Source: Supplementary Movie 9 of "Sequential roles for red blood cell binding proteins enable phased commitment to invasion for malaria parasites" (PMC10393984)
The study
The authors use live imaging and genome editing of the malaria parasite Plasmodium knowlesi to study how merozoites, the forms released from burst infected cells, invade red blood cells (RBCs), and what two parasite proteins that bind RBCs, NBPXa and DBPα, do. Earlier work showed that NBPXa is needed for growth in human RBCs.

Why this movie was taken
To follow NBPXa in live merozoites around the time of invasion. The parasites carry NBPXa tagged at its C-terminus with mNeonGreen (green), so green shows the tagged protein. The tag is on the part of the protein that stays with the parasite if the outer part is cut off. No inhibitor is mentioned for this movie. Left panel: transmitted light with green overlaid; right panel: green alone. Imaging was at 1 frame per second; the printed clock runs from 46 to 135 s (its zero is not stated, probably release of the merozoites). The RBCs are probably human. A scale bar is drawn but its length is not given.

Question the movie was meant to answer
Where is tagged NBPXa in merozoites that meet RBCs, and does its distribution change over time?

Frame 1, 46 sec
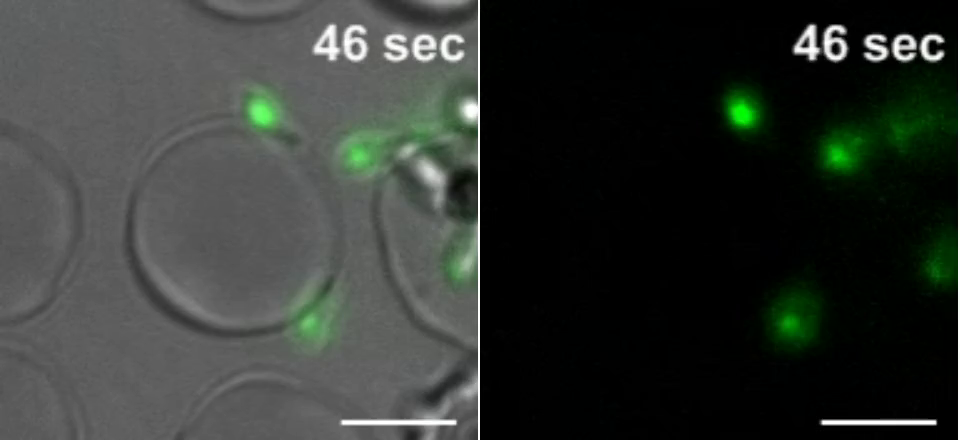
*Plasmodium knowlesi* merozoites have just left their spent host cell and must enter a new RBC within minutes, before they lose viability. Each is a polarised cell whose apical pole holds secretory organelles, the micronemes and rhoptries. In related parasites, these organelles release adhesins in stages: RBL-family proteins such as NBPXa bind the RBC and are linked to early deformation, DBP-family proteins such as DBPα follow, and then a tight junction forms and an actin-myosin motor drives entry. Because mNeonGreen sits on NBPXa's C-terminal, presumably cytoplasmic, tail, it reports where the membrane-anchored part lies, even after any shedding of the outer part.

At 46 s several merozoites are outside cells. Two touch the margin of the central RBC, one lies between it and its neighbour, and others remain near refractile, dark material that is probably the residual body with haemozoin. NBPXa is already uneven: the upper attached merozoite holds it in one intense, compact focus, whereas the lower one and the one between the cells show a dimmer focus within a fainter haze over the body. The focus is probably an apical store and the haze may be protein already on the surface, though focus differences could contribute. The central RBC is still smoothly round, with no clear deformation or entry.

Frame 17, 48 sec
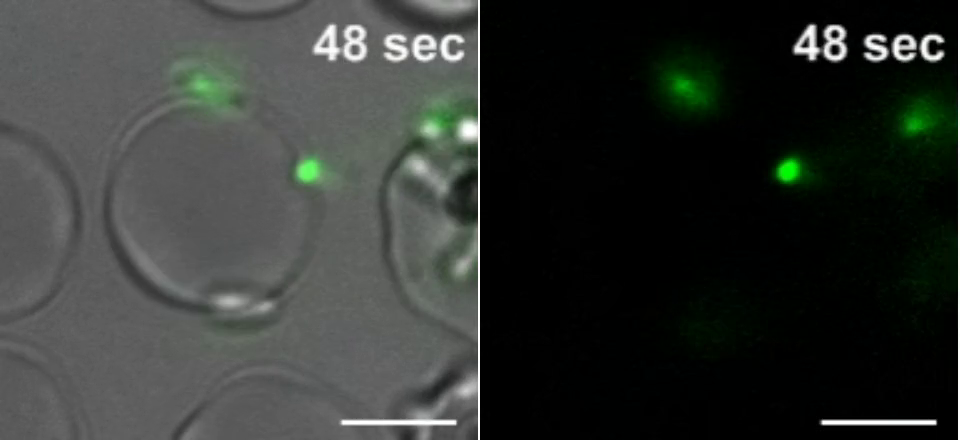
The merozoites are exploring the central RBC's surface, and a third now appears to have joined them. Relative to the cell, the upper merozoite slides along the margin and the lower one travels round toward the base, roughly a merozoite length in two seconds. *P. knowlesi* merozoites are known to glide on RBCs using their actin-myosin motor, so this is probably gliding. The RBC itself shifts while its neighbours stay put, so the parasites may be tugging or pushing it, though local flow is possible.

The merozoite that lay between the cells is probably the one now at the RBC's near side. NBPXa forms a sharp, intense focus at its RBC-facing end, with only a faint body trailing behind, as expected if its apical pole faces the membrane. Meanwhile the upper merozoite's focus becomes diffuse and the lower one's signal nearly vanishes within a second, more likely tilt or movement out of focus than loss of protein. These swings weaken the earlier reading of haze as surface NBPXa. Entry is not evident.

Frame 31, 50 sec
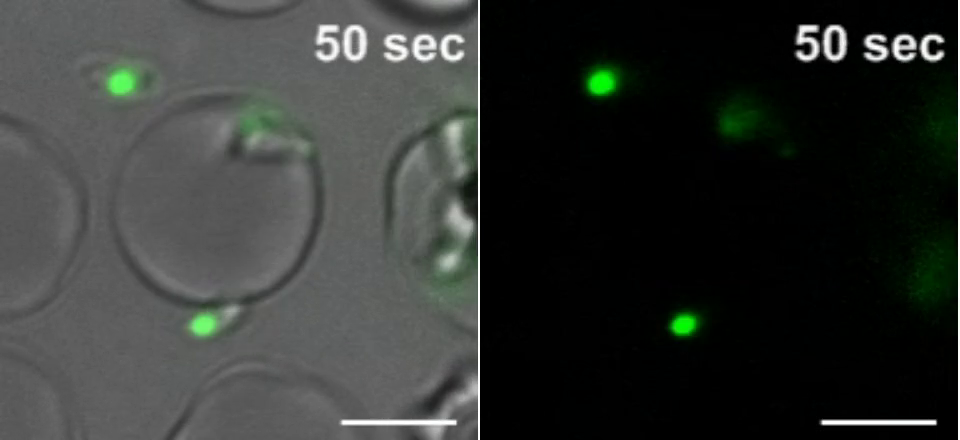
The merozoites now dent the central RBC for the first time, weakly and briefly. At 49 s the near-side merozoite lies lengthwise in a clear notch pushed into the margin, while the lower one presses a shallower dent into the base. By 50 s the margin is round again, with only a crease at the near-side parasite's front. In other work such early denting depends on the parasite's motor, so this is probably gliding force acting on a soft, elastic membrane.

The upper merozoite lets go and lies clear of the RBC by 50 s, so early attachment is reversible, as expected before a tight junction forms. Gliding on the coverslip or drift could carry it off.

The near-side merozoite moves over the edge and along the RBC's upper part while its NBPXa focus softens within a second. Over the same interval the detached and lower merozoites regain bright, compact foci. Such rapid, opposite changes point to tilting and focal depth rather than release or new synthesis, and show that an NBPXa store persists even after detachment.

The lower merozoite swivels until its focus points away from the membrane, its body still touching. If the focus marks the apical pole, this parasite is not yet oriented for entry.

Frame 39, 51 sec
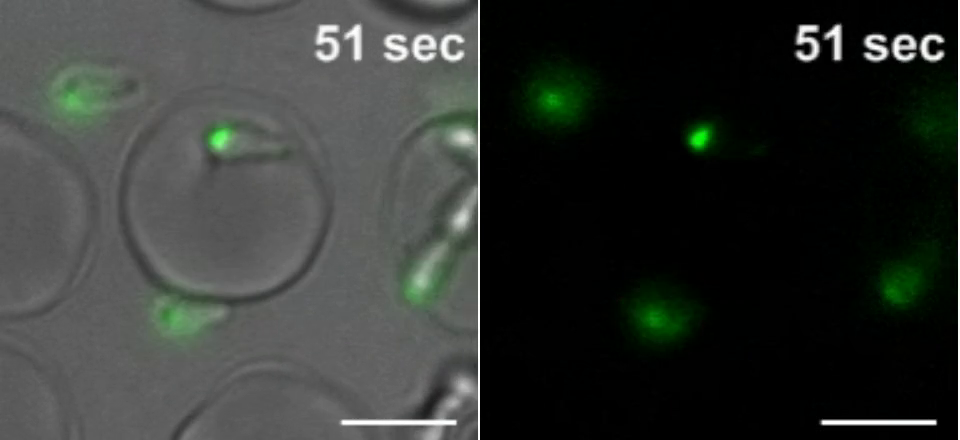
All three merozoites near the central RBC are travelling with their NBPXa-rich end in front, which supports gliding led by the apical pole. The near-side parasite crosses the RBC's face by about a fifth of the cell's diameter in one second, its compact focus leading and its body stretched behind. The lower one advances along the base, and the detached one keeps moving beyond the RBC, probably on the coverslip. Passive drift is unlikely because the RBCs shift slightly the other way.

A small dark crease lies beside the near-side parasite's tip, perhaps a shallow pinch in the membrane, but there is no deep indentation or entry.

NBPXa sharpens in the near-side merozoite as it spreads into haze in the other two. The RBC outlines change in the same second, so a shifted focal plane explains this better than protein release. The lower parasite's outward-pointing focus may therefore mark its direction of travel rather than failed orientation.

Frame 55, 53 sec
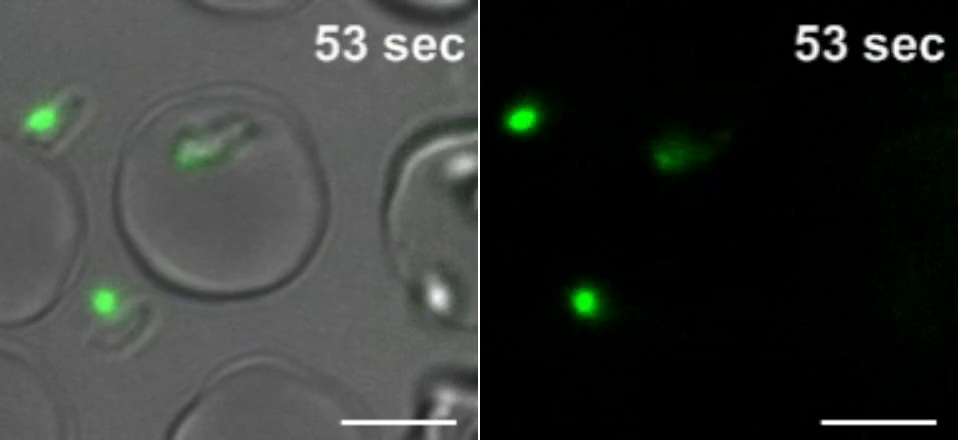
The lower merozoite abandons the central RBC, a second reversible contact without commitment to entry. It pulls clear by 52 s and by 53 s lies well away, having travelled about a third of an RBC diameter in two seconds with its NBPXa-rich end leading. If these RBCs are a typical human size, that is just over 1 µm/s, close to gliding speeds reported for *P. knowlesi* merozoites. The first merozoite to detach, also NBPXa end first, reaches the neighbouring RBC's margin and may be sampling a new host. The RBCs now shift slightly the same way, so drift may contribute, but too little to explain these movements.

The near-side parasite keeps crossing the central RBC, more slowly than before. Its NBPXa focus holds at 52 s, then becomes faint haze at 53 s, just as the other two foci sharpen. Tilt or depth remains likelier than release. The RBC stays round and the crease does not persist, so it was not the start of invasion.

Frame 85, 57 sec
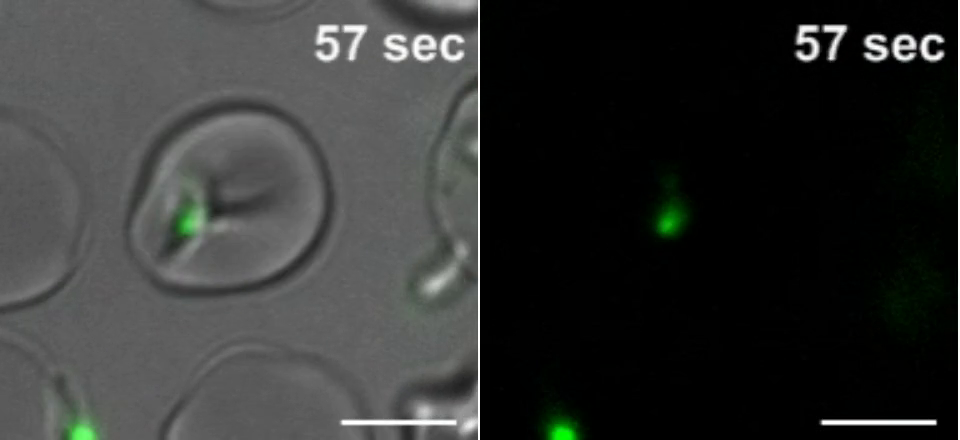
The remaining merozoite now strongly deforms the central RBC, moving from exploration to a more forceful interaction. From 53 to 55 s it crept over the surface, then it turned and advanced along one flank, NBPXa-rich end in front. Within the next second the round RBC becomes teardrop-shaped, with dark folds radiating from the parasite. Neighbouring RBCs keep their outlines, so a focus change cannot explain this. In other work, such wrapping precedes tight junction formation and depends on merozoite motility and RBL/DBP-type adhesin binding; here the motor is probably pulling on membrane held by such adhesins. Entry is not yet visible.

NBPXa in this parasite sharpens modestly at the leading end at 56 to 57 s, with faint signal behind. The tagged portion thus remains concentrated there as deformation begins, though tilt may explain the sharpening.

The other two merozoites reach different RBCs: one crosses onto the neighbour and leaves view, while the other meets a further cell's margin with a bright NBPXa focus.

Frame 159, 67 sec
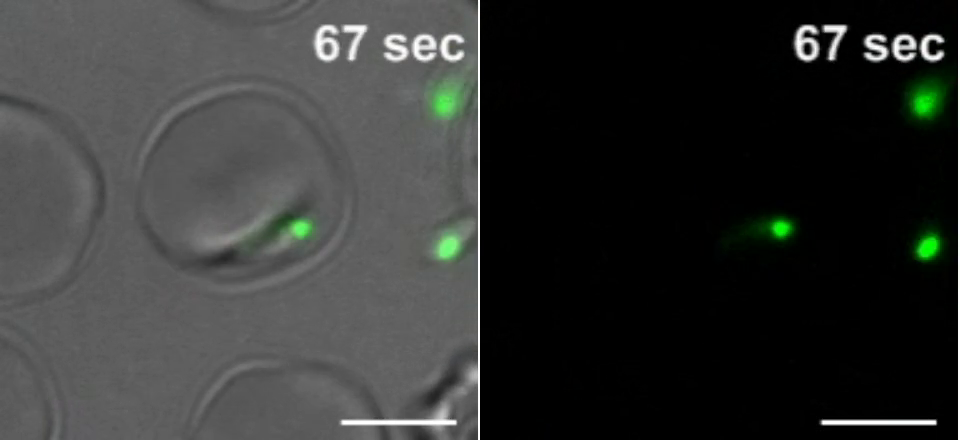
The merozoite keeps gripping and gliding over the central RBC, deforming it in brief pulses rather than wrapping it steadily. The teardrop shape of 57 s relaxes to round within a second, so the forceful stage I described then was transient. A weaker pinch follows at 59 to 60 s and relaxes by 62 s. At 64 to 65 s comes the strongest pulse, folding the cell across its whole width, but by 67 s only a crease along the parasite remains. The motor probably pulls until adhesin bonds slip or turn over, and the elastic RBC membrane then recoils.

Meanwhile the parasite travels from one flank around the base to the opposite side, NBPXa-rich end leading. NBPXa dims to haze at 58 to 60 s and is back as a bright, compact focus at 61 s. It softens for one second at 62 s, then stays compact from 63 to 67 s with a faint trail along the body. This recovery argues against bulk loss of the tagged portion, even through strong deformation. The body still lies stretched along the crease, with no evident entry.

Two further merozoites near the neighbouring RBC also show bright NBPXa foci.

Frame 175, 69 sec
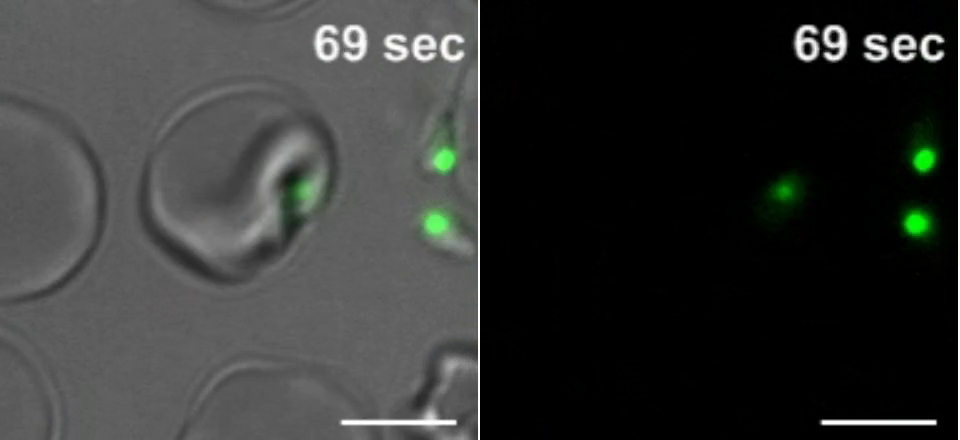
The merozoite again deforms the central RBC strongly, and this time the membrane folds around it. At 68 s the cell is flattened along the side being pulled. By 69 s the fold has reoriented into a deep curved trough enclosing the parasite, without the cell becoming round in between. This looks more like wrapping than the earlier pulses, and probably reflects motor force acting through adhesins that now hold more firmly. The parasite's leading end itself advances little, by less than a tenth of the RBC's diameter, so in this second the motor's work seems to go mainly into moving membrane rather than parasite. Entry is still not evident.

NBPXa stays compact at the leading end through 68 s, then becomes dimmer and softer at 69 s. The nearby merozoites sharpen in that same second, so general bleaching cannot explain the dimming. Tilt or a depth change as the membrane buckles remains likely; redistribution is possible but needs persistent dimming to support it. The upper nearby parasite moves along the neighbouring RBC's margin, NBPXa focus leading and faint signal trailing.

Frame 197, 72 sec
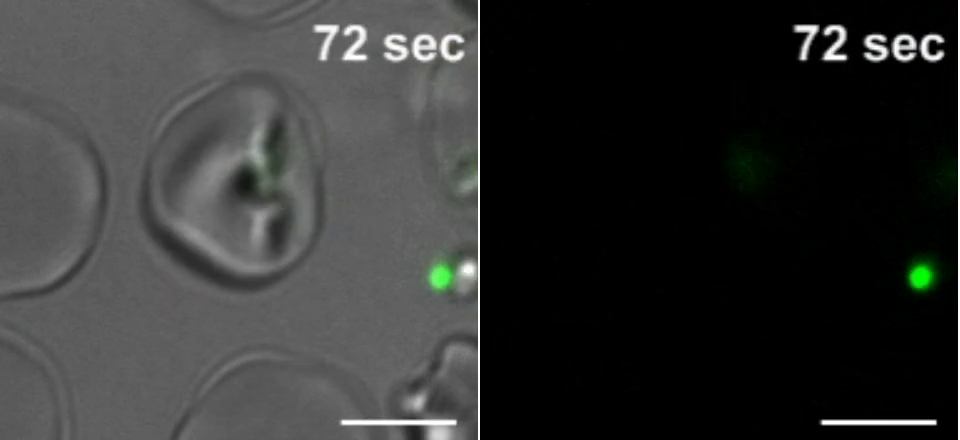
The central merozoite now holds its RBC in a sustained deformation. Unlike the earlier pulses, the cell does not recoil between 69 and 72 s. The trough persists at 70 s, stretches along the flank at 71 s, then reorganises by 72 s into creases converging near the parasite as it moves inward from the margin. This suggests firmer adhesin bonds transmitting motor force to one patch of membrane, as expected close to apical commitment, but neither a junction nor entry is visible.

NBPXa in this parasite falls to faint, roughly merozoite-sized haze from 70 to 72 s. Its total signal drops to about a third of the gliding level, not just its sharpness. Spreading over the surface should mostly move signal rather than remove it, so the parasite has more likely been carried out of the focal plane within the fold, as in the reversible dimming at 58 to 60 s. Bleaching is unlikely because a nearby merozoite stays bright while its focus swaps sides around an adjoining refractile body, perhaps turning as it moves. The other neighbour also dims while leaving view, without comparable wrapping.

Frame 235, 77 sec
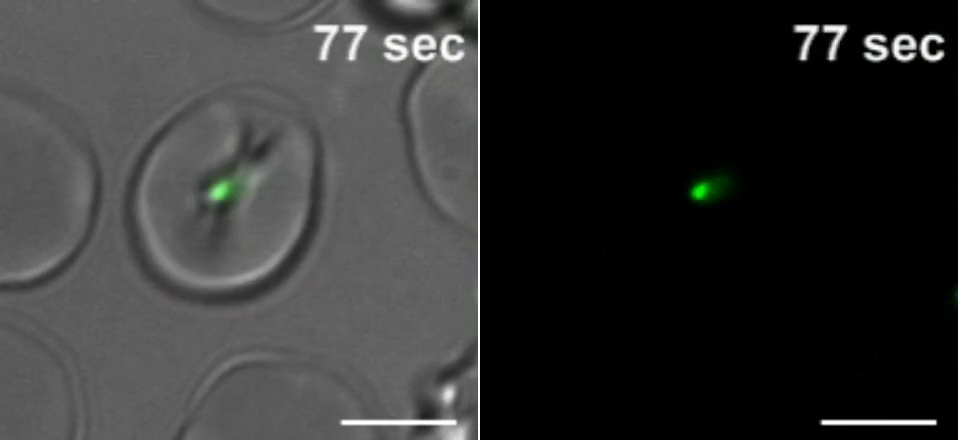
The merozoite keeps a persistent hold on the central RBC, but its apical end is not yet fixed in place. The RBC outline partly relaxes at 73 s, is drawn toward the trailing side at 74 s, and buckles again at 76 s, when creases radiate from close to the NBPXa focus. That pattern suggests motor force concentrated near the apical contact, probably through adhesins. After barely moving from 73 to 75 s, the focus advances about a fifth of an RBC diameter by 77 s as the body swings round behind it. The RBC shifts and changes shape at the same time, so moving membrane probably carries it part of the way. By 77 s the RBC is rounder with creases along the parasite, but neither a junction nor entry is evident.

NBPXa returns as a compact leading focus by 73 s and stays there to 77 s, with faint signal trailing along the body. The dimming at 70 to 72 s was therefore probably tilt or depth, not lasting redistribution. The remaining nearby merozoite dims and recovers similarly at 74 to 75 s, then leaves view.

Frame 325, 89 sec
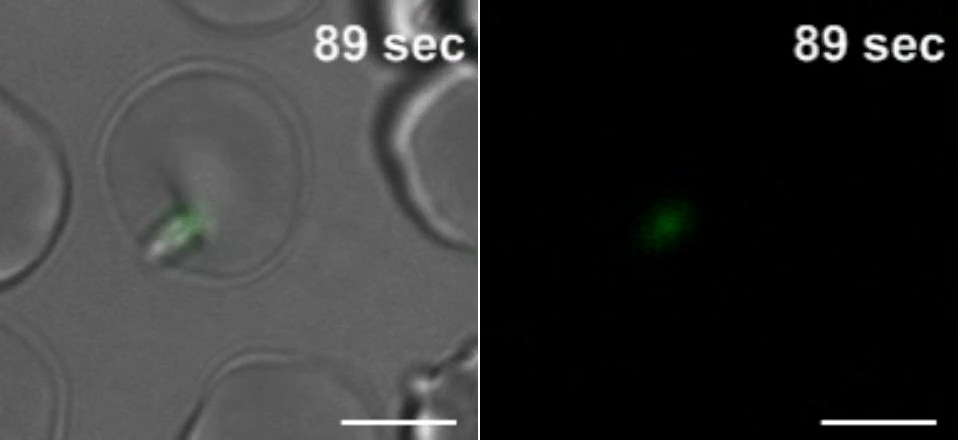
The merozoite drives the central RBC through further cycles of relaxation and forceful folding, then ends with its body set radially at the cell's margin. The RBC is nearly round at 79 to 80 s, dents along one flank at 81 s and is squeezed into a narrow, deeply folded pear shape at 82 s, a stronger pulse than the dent before it. It partly recovers at 83 s. The parasite then swings its NBPXa-rich end inward, and by 87 s deep folds cross the cell. From 88 to 89 s the RBC recoils to round, leaving only a narrow pinch where the body lies, its rear at the margin and its NBPXa end inward. The parasite has shifted back about a quarter of a cell diameter, perhaps carried by recoil. The sustained hold from 69 s was therefore not final commitment. The new posture could begin apical reorientation, but neither a junction nor progressive entry is visible.

NBPXa alternates between haze and focus about once every second or two: hazy at 80 to 81 s, a compact focus at 82 s, partly spread at 83 s, focused from 84 to 87 s, then haze at 88 to 89 s. These reversals fit tilt or depth; only persistent dispersal would support redistribution over the parasite surface.

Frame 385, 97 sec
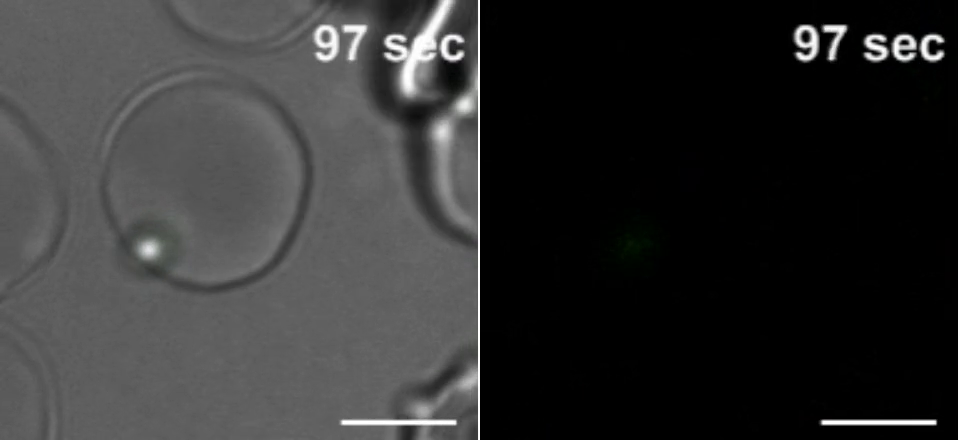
The merozoite stops gliding and deforming the central RBC and settles at one site near its margin. The pinch is still there at 90 s. By 91 s the creases are gone and the stretched body has become a compact, refractile spot, and the RBC stays smooth to 97 s. The spot shifts only about a tenth of an RBC diameter, mostly along the margin, in six seconds, far slower than before. The parasite has probably swung upright, so that we view it end-on, with its apical pole perhaps against the membrane. In an unlabelled invasion filmed in the same study, deformation ends in the same way: the RBC rounds up with a bright spot at its edge, and the parasite then enters there. In P. falciparum too, deformation gives way to a rest before entry [PMC4344246]. No junction or entry is visible here, and a stalled attachment would look similar.

NBPXa, already faint at 90 s, dims further at 91 s, is almost undetectable at 92 to 95 s, then faintly returns by 97 s as a small haze at the parasite. Because RBC outlines also change, reorientation and depth probably explain much of this. Spreading or loss of the tagged portion remains possible, but the partial return argues against complete loss.

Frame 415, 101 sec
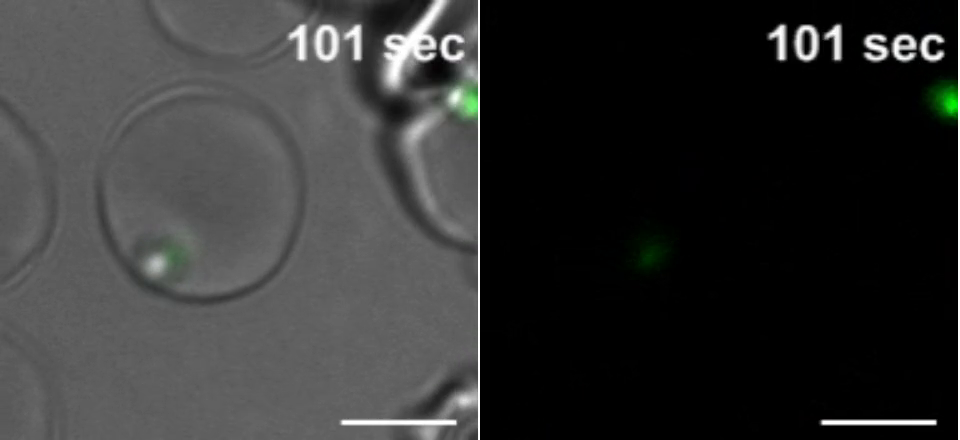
The merozoite stays anchored near the margin of the central RBC but slowly reorients, bringing its NBPXa-rich end toward the cell's interior. At 97 s the faint NBPXa haze almost overlapped the refractile spot. From 99 s it lies beside the spot on the inward side, and by 101 s it is a weak but tighter focus about a tenth of an RBC diameter from it. The spot itself moves inward even less, and the RBC stays smooth. The parasite is therefore probably no longer end-on but tilted over its attachment site, or its apical end is starting to enter. Without a visible junction or constriction, these cannot be separated.

The gradual return of NBPXa argues further against its loss at 91 to 95 s, although the focus remains much dimmer than during gliding. Another merozoite, reappearing beside the adjoining RBC, shows a bright focus at 100 to 101 s, so general bleaching does not explain that. Depth, tilt or partial redistribution could.

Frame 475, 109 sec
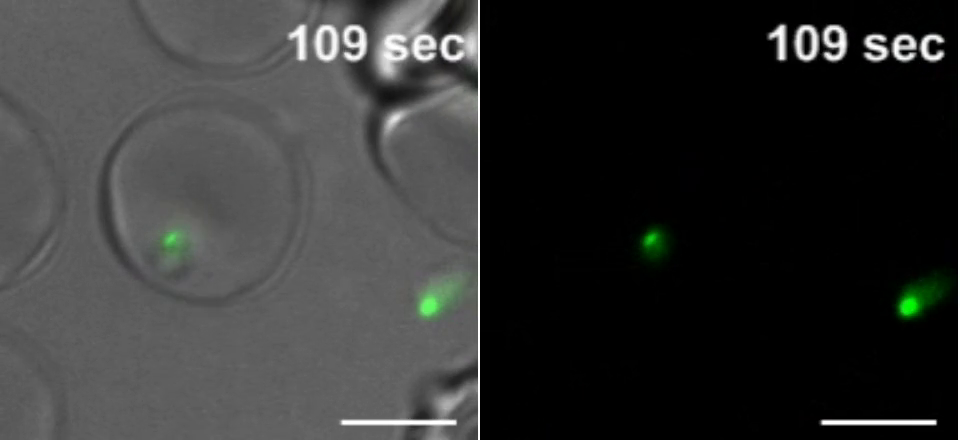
The merozoite is now probably passing into the central RBC, apical end first, although tilting in place could look similar. The refractile spot goes on fading and is lost by about 108 s, as the NBPXa focus sharpens beside it. By 109 s the focus has moved inward by about a tenth of an RBC diameter, with a faint, merozoite-sized body between it and the margin. In an unlabelled invasion filmed in the same study, the matching spot sank into the cell over about 15 s; here it has taken about 17 s. The RBC stays smooth, as expected if a tight junction now carries the motor's force and the parasite slides inward instead of tugging the membrane. The changing focal plane may explain part of the fading, and no junction or constriction is visible.

NBPXa brightens into a compact inward-facing focus, so the dim signal at 91 to 101 s was mostly orientation or depth, weakening my suggestion of partial redistribution. Much of the tagged portion evidently remains at the apical end.

Another merozoite emerges into the space between RBCs and advances slowly, probably gliding on the coverslip. Its NBPXa goes from a bright focus at 104 s to haze at 105 s and back to a bright leading focus by 107 s, without any comparable RBC contact.

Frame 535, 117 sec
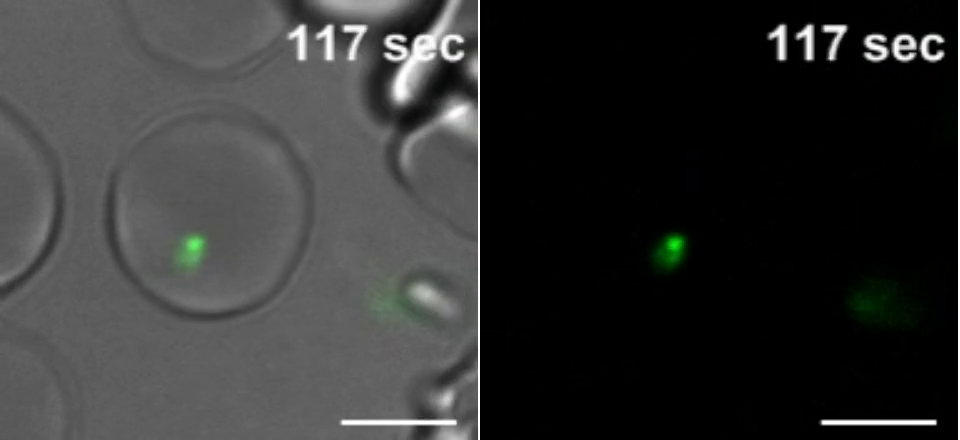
The merozoite in the central RBC continues to move slowly inward, NBPXa-rich end first, which strengthens the case for entry but does not prove it. Relative to the RBC, the focus advances by under a tenth of the cell's diameter in eight seconds, with no tugging or folding of the membrane. A small dark spot persists behind it and fades by 117 s; it may be the entry site or the parasite's rear, although the focal plane also changes. A tight junction could account for this smooth, slow movement, but neither a junction, a constriction nor a surrounding vacuole is visible.

NBPXa remains a compact inward-facing focus with faint signal along the trailing body. The tagged portion therefore stays mostly apical, as during gliding.

The merozoite between the RBCs swings round and its NBPXa flickers: dim at 113 s, bright at 114 s, then diffuse by 117 s while its body stays sharp. Its apical end may be lifting out of focus, so this haze need not signify release.

